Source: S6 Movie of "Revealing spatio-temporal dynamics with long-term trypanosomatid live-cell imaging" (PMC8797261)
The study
The authors confine procyclic (insect-form) Trypanosoma brucei, a highly motile parasite with a flagellum attached along its cell body, in shallow agarose microwells filled with liquid medium. Cells can swim but stay near the focal plane, so they can be filmed for up to 24 h, including during drug or RNAi treatment.

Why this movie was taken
It is part of the loss-of-function tests. The cells carry an analog-sensitive version of the Polo-like kinase homolog TbPLK (TbPLKas), which the drug 3MB-PP1 inhibits. They were incubated with 2.5 μM 3MB-PP1 for 3 h before plating in 100×100×4 μm wells. Single-panel DIC (transmitted light), with no fluorescent marker; 40×/1.3 NA oil lens, 30 ms exposures, one image every 5 min for 24 h, so cells can change position and posture greatly between frames. The roughly square outline is the microwell wall. Scale bar 20 µm.

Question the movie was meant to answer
When TbPLK is inhibited, what happens over time to the shape of the cells, to their flagella and to cell division?

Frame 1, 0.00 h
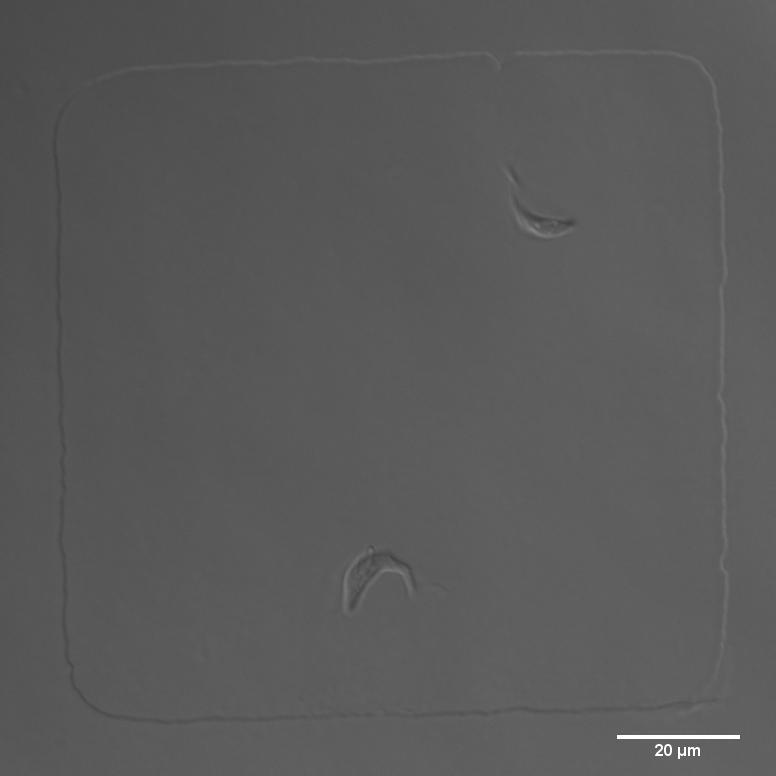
Two procyclic trypanosomes share the well, each an elongated cell shaped by a corset of microtubules beneath its membrane. A single flagellum leaves the pocket near the posterior end and runs along the body to the anterior tip, held by the flagellum attachment zone (FAZ), so its beat bends the whole cell. Normally the cell builds a new flagellum beside the old one and lays down a new FAZ with it. Work elsewhere shows that the FAZ helps set where the cleavage furrow starts, and that TbPLK acts at the basal bodies, the bilobe and the growing FAZ tip. Inhibiting it should therefore uncouple flagellum growth from attachment and disturb division, while growth and DNA replication may continue.

After at least 3 h in 3MB-PP1, both cells still have a recognisable tapered form. One is strongly arched and relatively thick, with a thin flagellar tip extending past its narrow end; the other is a slimmer crescent whose thin end is partly lost from focus. Such curvature fits a swimming posture, so it is not yet evidence of a defect. The small bump on the arched cell's outer bend could be an emerging new flagellum, but one frame cannot settle that. Neither cell shows a clear cleavage furrow or a long detached flagellum.

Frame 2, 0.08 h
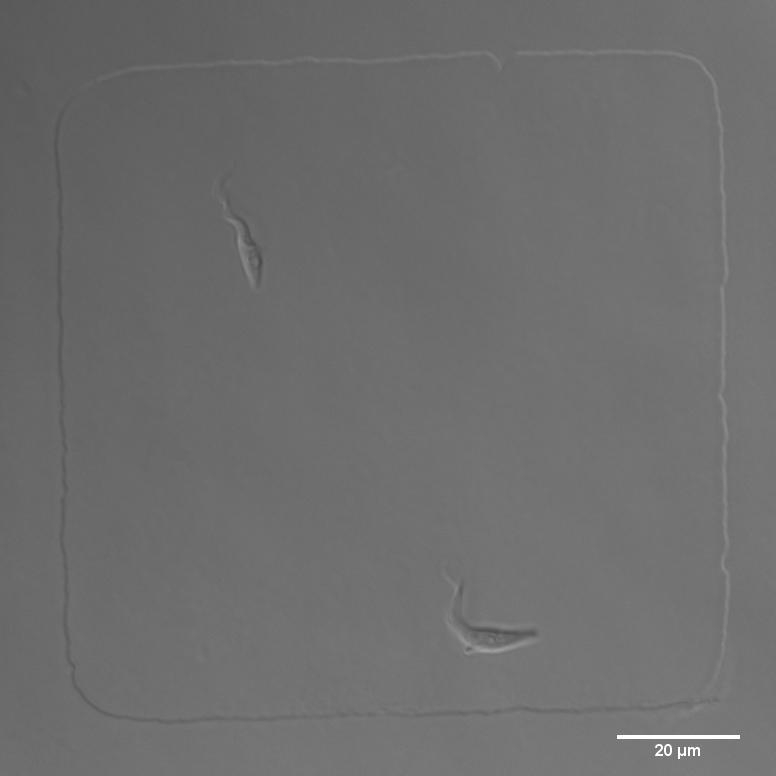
Both trypanosomes are still swimming, so flagellar beating survives several hours of TbPLK inhibition. Matched by shape, the slim cell has moved about 50 µm and the thicker one about 20 µm. These are minimum distances, because 5 min leaves room for many turns. The slim cell's narrow anterior half is thrown into waves that continue into its flagellar tip, as expected when an attached flagellum bends the body. Its old flagellum and FAZ were probably built before the drug was added; the kinase is needed mainly to assemble the new set.

The thicker cell has opened from an arch into an L, so much of its earlier curvature was posture. Its small bump has travelled with it, again on the outer side of the bend, and so belongs to the cell or is stuck to it. A short, poorly attached new flagellum is possible, but its mid-body position, well forward of the blunt end, leaves this uncertain. Neither cell shows a cleavage furrow.

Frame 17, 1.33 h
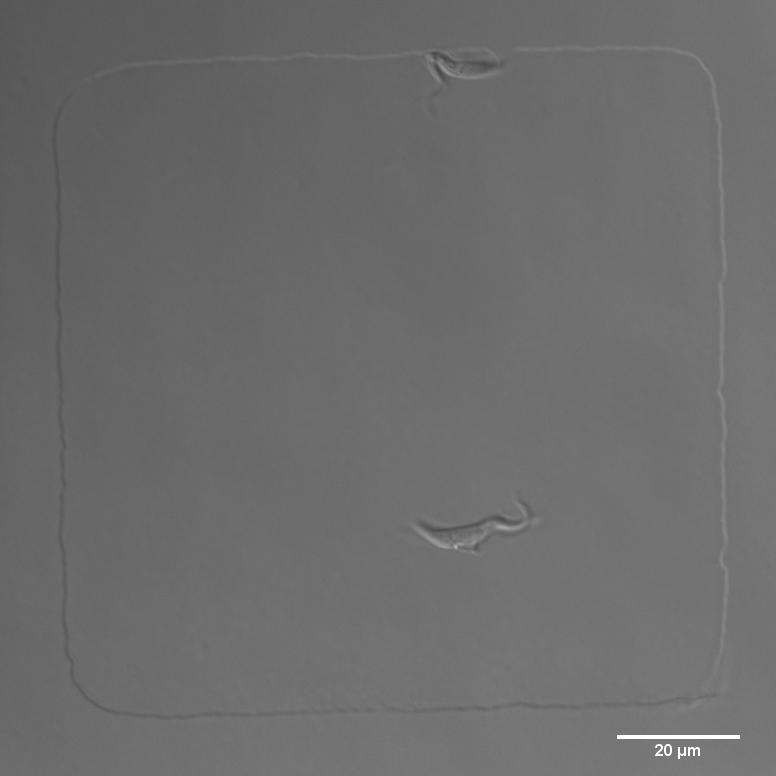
The thicker trypanosome is growing a new flagellum that is not held along the cell body, and it stands out as a loop with both ends on the body. The loop is already clear at 0.25 h and recurs at 0.42, 0.66, 0.91 and 1.08 h; the short spur at 0.50 h and the forward projection now are probably the same loop folded or seen edge-on. One end leaves the posterior half, where the new flagellum should emerge, and the other meets the body further forward. Measured along its curve it is roughly 10 µm long at 0.42 h and 12 µm at 1.08 h, so it is probably elongating, though focus limits the measurement.

A loop is what a flagellum without a FAZ should form if its tip is still held. In procyclic cells a mobile junction, the flagella connector, ties the new tip to the side of the old flagellum, and it can persist on new flagella that have come off the body (PMC1857822). After TbPLK knockdown the new FAZ is short and the new flagellum detaches yet reaches normal length (PMC7653357). The connector is my inference; DIC cannot show it. The anterior end stays wavy, as expected of an old flagellum that is still attached and beating.

The slimmer cell is bent against the well wall, and contact could explain its hook. The cells crossed paths and separated, and neither has a furrow.

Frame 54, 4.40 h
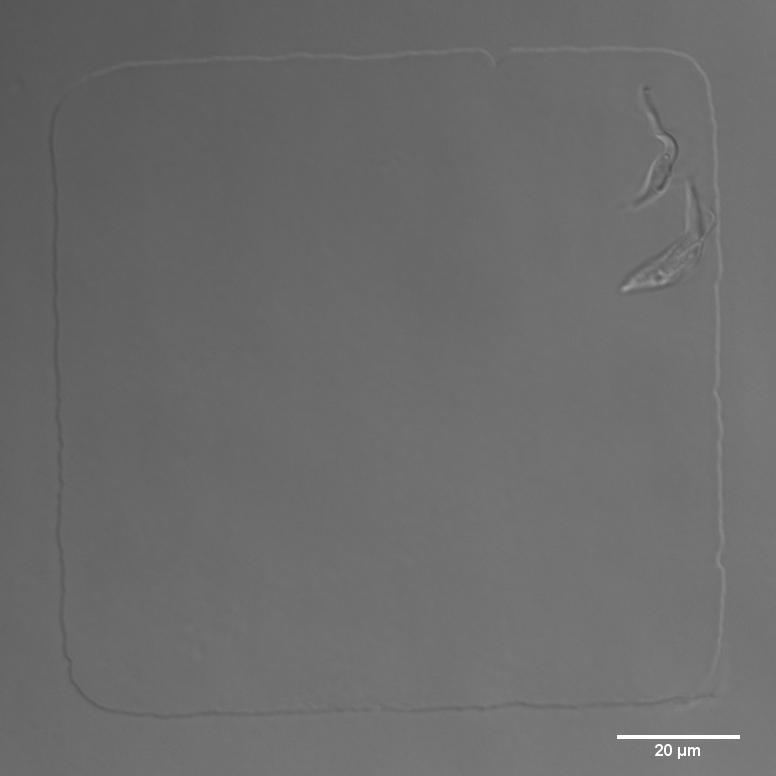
Both trypanosomes now carry a new flagellum that is free of the cell body, and the larger cell's flagellum has probably lost its hold at the tip as well. The larger cell's loop had grown to about 18 µm along its curve by 3.16 h and then stood out as a narrow hairpin. By 3.99 h it was a single strand with a curled free end, lying against the wall. The tip was probably released from the old flagellum, leaving the flagellum anchored only near its base. The slimmer cell raised a small loop of its own by 2.16 h, later than its neighbour, so the two probably began this round of flagellum assembly at different times. Axoneme assembly is probably continuing while inhibited TbPLK fails to support new FAZ growth.

The larger cell stayed by the same side wall and corner from 3.40 to 4.07 h and was near it again from 4.24 h, often with its posterior tip pressed into the wall, while the slimmer cell roamed. It now has a broad posterior body, about 5–6 µm across, a narrow anterior end and a thin filament curling toward the wall. Flattening or viewing angle may contribute to that width.

There are still two cells and no clear furrow after more than 7 h in drug. Procyclic cycles usually last about 8–10 h, so this does not yet prove a division block.

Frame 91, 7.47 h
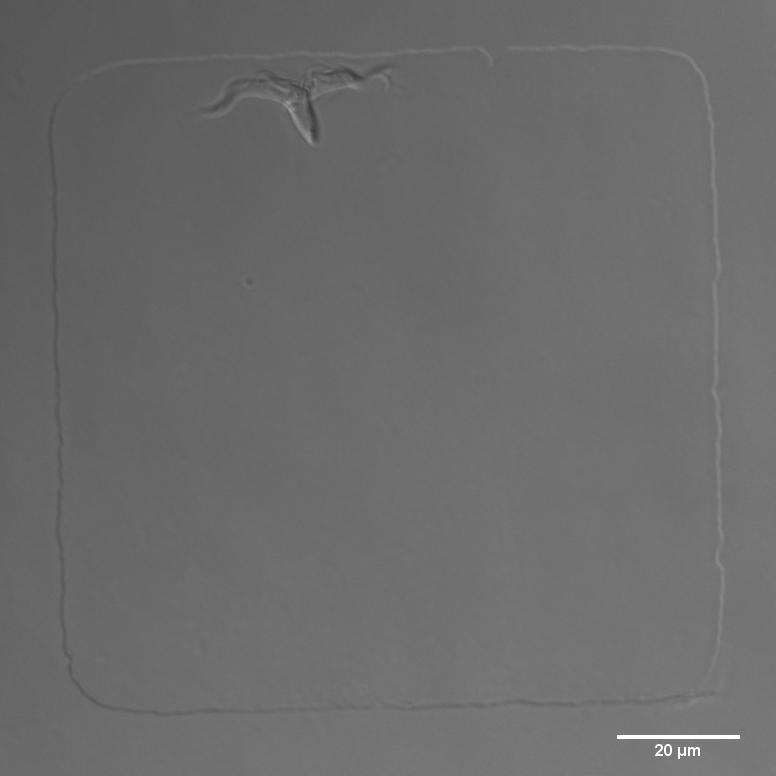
Both trypanosomes keep swimming with a long new flagellum that is not held to the body, and neither has divided. On the slimmer cell a single filament leaves the flank near the posterior end; it measured at least 14 µm at 5.98 h and about 15 µm at 7.22 h, so it is probably approaching full length. The larger cell has carried its own free filament throughout, at 4.65, 5.23 and 6.31 h among other times, and at 6.98 h two fine strands stand off its outer side, either two flagella or two parts of a loop. The old, attached flagellum still bends the anterior half of each cell into waves, so flagellum assembly has outrun FAZ extension without stopping the established motor.

The three-armed shape against the wall is two overlapping cells, not a furrow. They were separate bodies half an hour earlier, touching only through a thin strand where their anterior ends met, and were fully apart at 7.06 and 7.22 h. The larger cell's blunt posterior points into the well. Fine filaments fray from the far arm, but the overlap hides which cell they belong to.

With at least 10.5 h in drug and still two cells, division looks delayed, although their cycle stage at drug addition is unknown.

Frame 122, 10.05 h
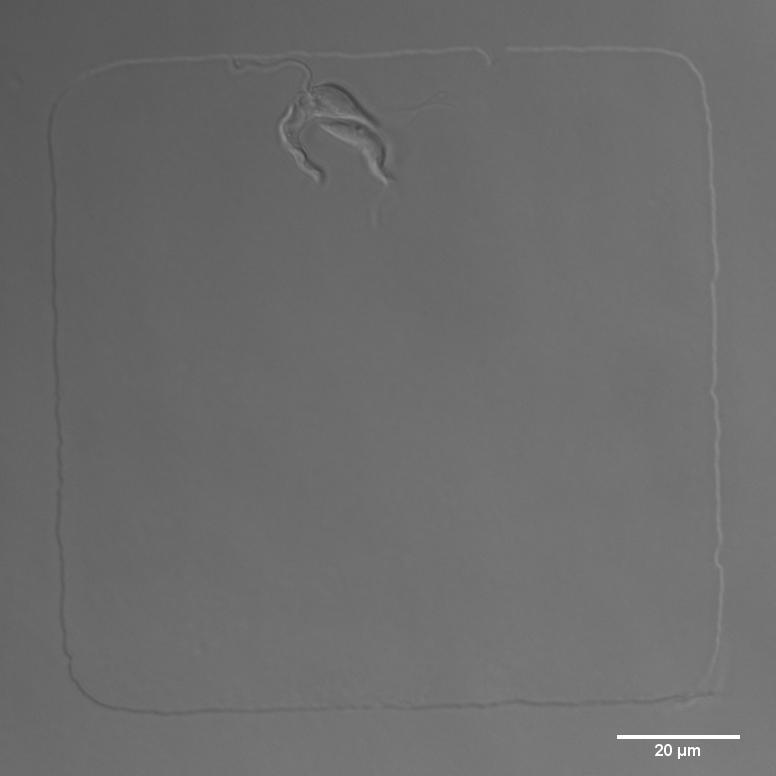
The larger trypanosome has stopped roaming and mostly pivots in place, while the slimmer one still swims freely. The larger cell has stayed beside the same wall in every view since 7.31 h, its blunt posterior swinging to different angles. Until about 8.2 h its long free filament trailed along the wall in one direction; from 8.64 h it runs along the wall in the other, and it now measures about 17 µm along its curves. This is probably a new flagellum attached to the body only near its base. Because the cell lingered here for an hour before the filament settled, wall contact or weak propulsion may have stopped it first, with the filament then snagging on or adhering to the agarose.

The slimmer cell had left by 7.64 h and crossed the well repeatedly, trailing a fine filament from its flank at 7.89, 9.55 and 9.88 h. At 7.89 h the larger cell's anterior arm is itself frayed, so some of the filaments seen during the overlap were probably its own.

The paired bodies now are again two cells meeting, not a furrow: the slimmer one was across the well at 9.63 h and alone in mid-well at 9.97 h. After at least 13 h in drug, longer than a typical procyclic cycle, neither has divided, strengthening the case for a cytokinesis block.

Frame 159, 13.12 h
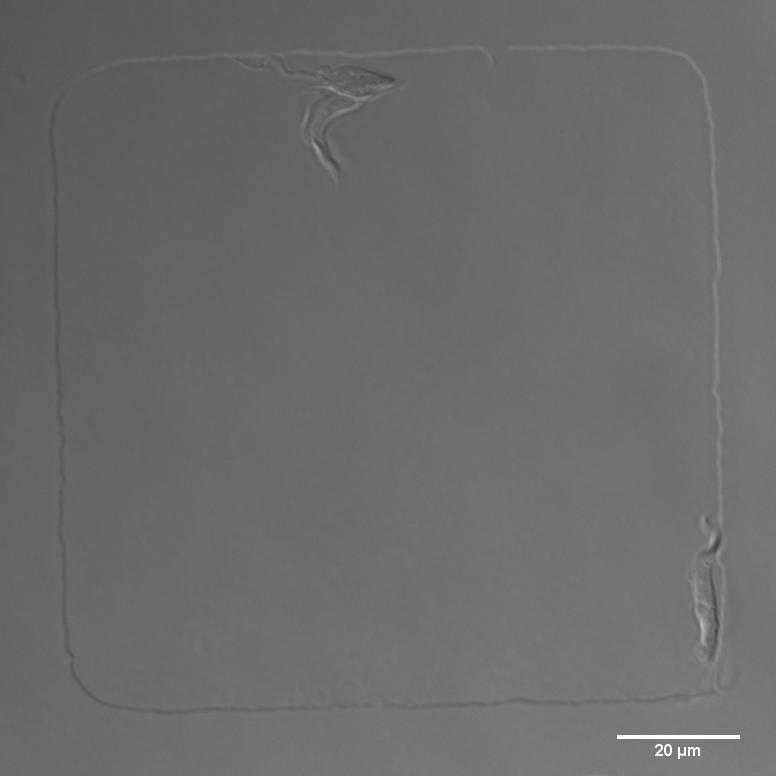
The slimmer trypanosome has also stopped roaming, while the larger one stays held at its wall. The slimmer cell crossed the well until about 11.8 h, and from 11.96 h it has been lodged against a side wall, posterior end in the corner and anterior end pointing into the well. Its anterior keeps changing shape between views, so it probably still beats; driving against the corner could hold it there, and lost motility is not needed to explain the stall. Its free filament was about 15 µm long at 10.63 and 10.96 h, much as at 7.22 h, so this new flagellum has probably stopped elongating at near full length rather than growing on without limit.

The larger cell looks tethered by its free flagellum. From 10.38 h the outer part of the filament keeps nearly the same coil on the same stretch of wall while the body swings around the base. Its wavy anterior arm suggests that the old flagellum still drives the body. The posterior half has become a broad spindle, with a thin sheet of cell body between it and the anterior arm.

The cleft between the two arms is probably a fold, because the body was a continuous arch at 11.71 and 12.12 h. After at least 16 h in drug there are still two cells, which further supports blocked cytokinesis.

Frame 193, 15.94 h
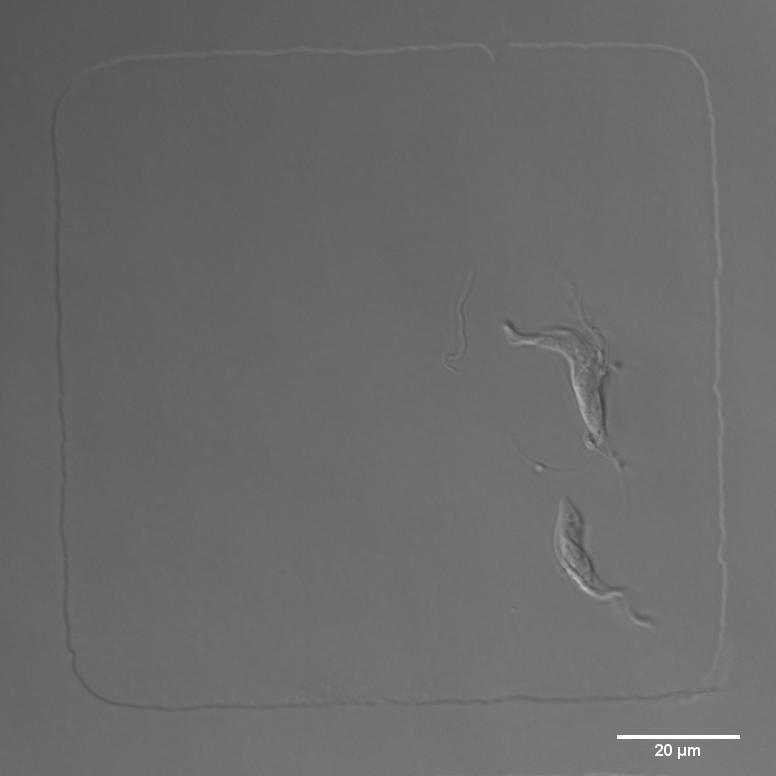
A flagellum has probably broken away: a wavy filament about 17 µm long lies in the medium with no body visibly joined to it, and a finer, beaded thread floats between the trypanosomes. I did not see the break, and an out-of-focus link to the larger cell remains possible. The slimmer cell is one candidate parent. Its filament still looped from its flank at 13.79 h, but no long one is seen on it between 14.20 and 15.94 h. A flagellum anchored only at its base would be easy to shear off.

The larger cell came off the wall between 13.45 and 13.54 h, taking its filaments with it, so the tether let go. In that step a straight thread about 13 µm long appeared at its posterior tip, where there had been at most a stub. That is too fast for flagellum growth, so the thread is probably a membrane strand drawn out as the cell pulled free, or an existing flagellum caught there. By 15.53 h at least three further threads fanned from its bend, which suggests several unattached flagella made without division, though some may be membrane or stuck fragments.

The larger cell swam into the slimmer one's corner at 13.95–14.12 h, and by 14.20 h the slimmer cell was loose. Both roam again, so their stalls were temporary. With at least 18.9 h in drug and neither cell divided, a cytokinesis block is now well supported.

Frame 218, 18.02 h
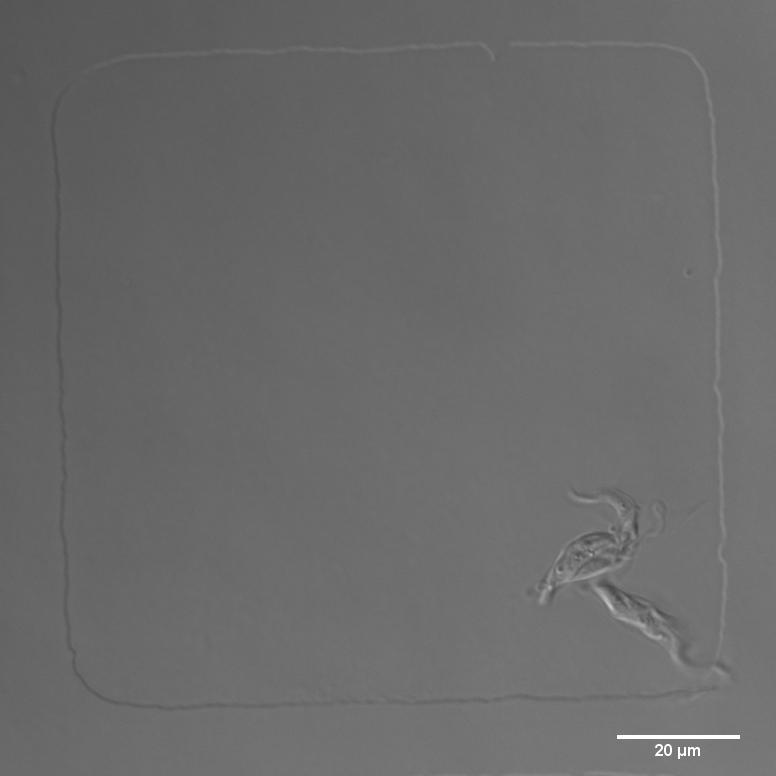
Flagella, or long pieces of them, have now come off the cells. At 16.19 h a wavy filament about 17 µm long with a hooked end lay more than 25 µm from either trypanosome, while a beaded thread lay between the two cells. A similar hook- or ring-ended filament drifted loose at 16.53, 16.69, 16.78 and 16.86 h. At 17.94 h one such filament lay free while another, equally long, was still joined to the larger cell. This is no focus effect hiding a link: the gap is wider than a whole cell. The parent cell is not shown. Anchorage only at the base, without a FAZ, probably lets beating or snagging shear a new flagellum off.

The larger cell still carries several threads at its bend while both cells keep swimming. At 16.28 h a beaded thread about 19 µm long reached out from its side, and by 16.61, 17.36 and 17.77 h fine filaments and small knobs crowded the bend. Continued flagellum assembly without FAZ extension would give this, although some knobs may be membrane swellings, and some threads may be membrane strands or shed pieces that have stuck.

The slimmer cell was in the opposite corner at 17.69 h, so the pair now are two cells meeting, not dividing. The upper, larger one has a free looped filament and a granular body about 7 µm wide, fitting growth without division, though flattening could contribute. After at least 21 h in drug, neither has completed cytokinesis.

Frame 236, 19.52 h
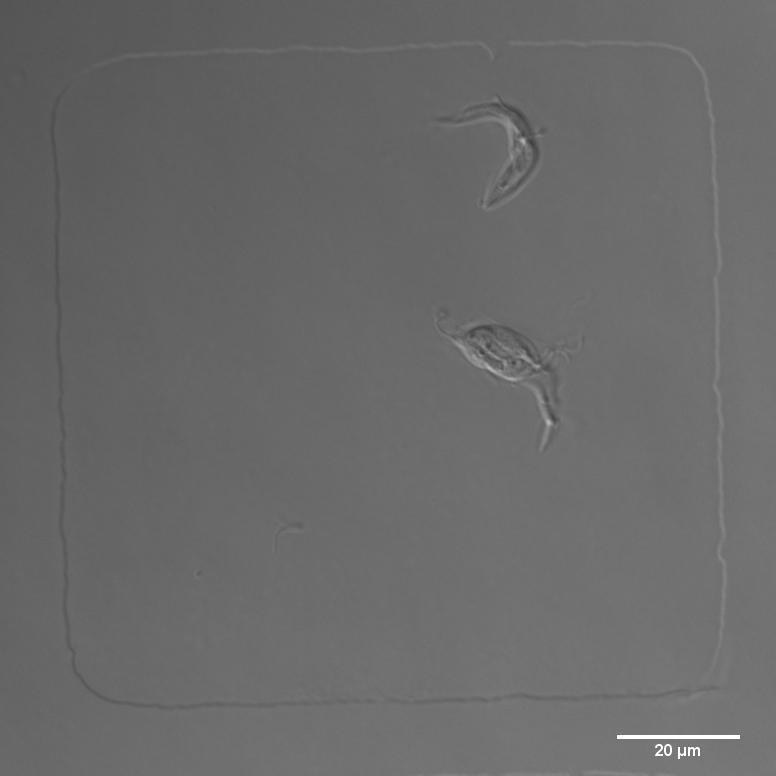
Shed flagellar pieces keep drifting in the well, and the larger trypanosome can be seen parting from one. At 18.60–18.77 h a filament with a ring at its end trailed from the larger cell's posterior end; by 18.85 h a matching filament lay loose nearly 20 µm away, and at 19.02 h one about 17 µm long lay more than 30 µm from either cell. Since such filaments were already loose earlier, this one may have been picked up and dropped rather than freshly torn off. A shorter piece, curved or forked, is also loose: pieces of 6–7 µm appear at 18.10–18.35 h and again from 19.27 h, and one now lies about 40 µm from the larger cell. It could be a fragment of a flagellum, or a longer one partly out of focus.

The larger cell still carries several threads at its bend, one ending in a knob at 19.02 h, perhaps a membrane swelling. Its body is now about 8 µm wide, tapering abruptly at both ends, which fits growth without cytokinesis.

The slimmer cell keeps its arched form, with short spurs at the bend and, at 19.10–19.18 h, a small frayed thread near its posterior end, but no long filament of its own stands out.

The cells touched at 19.27 h and parted intact: still two cells, undivided after at least 22.5 h in drug.

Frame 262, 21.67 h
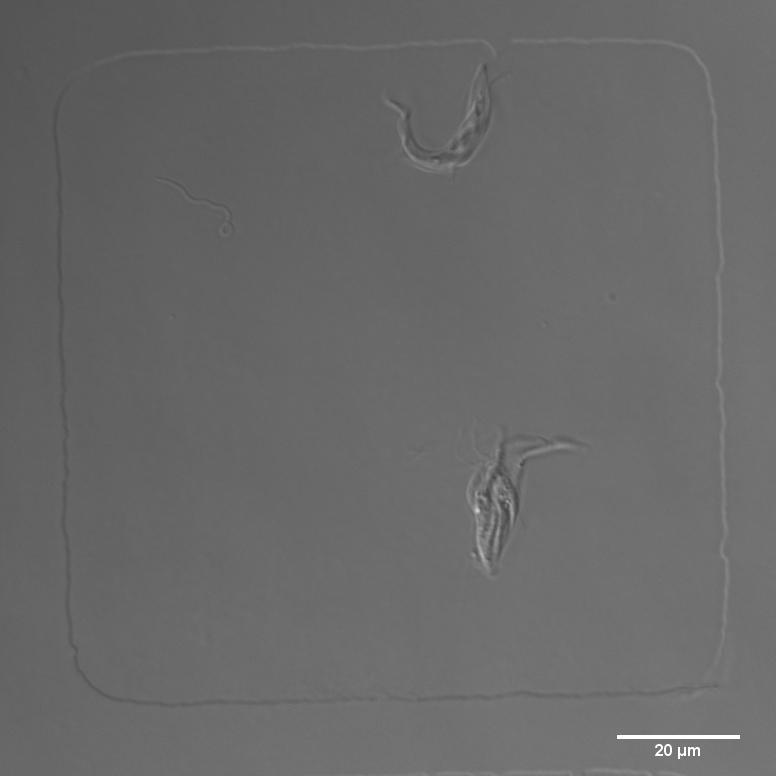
Shed flagellar material now moves between loose and stuck, while both trypanosomes still carry unattached threads. A wavy filament about 16 µm long, ending in a ring about 2–3 µm across, lies some 30 µm from the nearer cell; the ring is probably a membrane swelling or coiled tip. Much the same filament lay against the slimmer cell's posterior flank at 19.85 h, was loose by 19.93 h, lay against that flank again at 21.43 h and was loose at 21.51 h. It probably sticks to cells it meets, by snagging or membrane contact. A second, short forked piece drifted separately at 20.26–20.68 h, so at least two pieces have been shed.

This complicates counting flagella. At 20.26 h about 12 µm of filament stood off the slimmer cell, and at 20.35–20.43 h one trailed from its posterior tip. That is too much to have regrown since 19.52 h, so it was either out of focus before or, perhaps more likely, a shed filament caught on the cell. Its short spurs at the bend recur and are more probably its own.

The larger cell remains about 8 µm wide and strongly ridged, with knobbed threads at its bend. Its anterior looks forked at 20.60 and 21.34 h, and a stub now stands beside the bent arm. Bundled flagella or folding explain this better than a furrow, since no split runs into the body.

Both still swim, undivided after at least 24.6 h in drug, so cytokinesis fails while motility survives.

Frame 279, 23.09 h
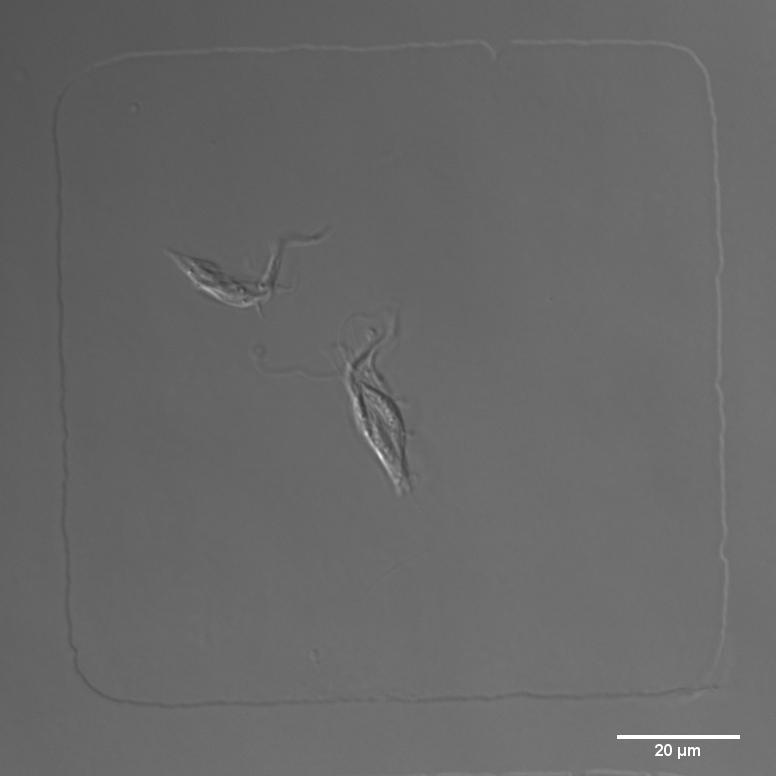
The larger trypanosome still carries, as a tuft, flagella that it cannot hold to its body. At least three fine filaments, some looped and one near a small ring, fan out from its narrowing front half. Threads had crowded this region for hours, and I cannot show that their number is still rising. Several ridges run along the body, which is still about 8 µm wide. They may be bundled microtubules, attached flagella or folds; the fork at the front changes between views and does not divide the body, so I would not call it a furrow.

The slimmer cell has short spurs on several sides of its bend, so it too may now have more than one new flagellum, while its wavy front arm suggests that the old one still beats.

The ring-ended filament now reaching the larger cell is probably the shed one, touching or snagged: at 22.59 h it lay about 50 µm away, with a second fragment loose elsewhere in the well.

Both cells still cross the well, and neither has divided after at least 26 h in drug.

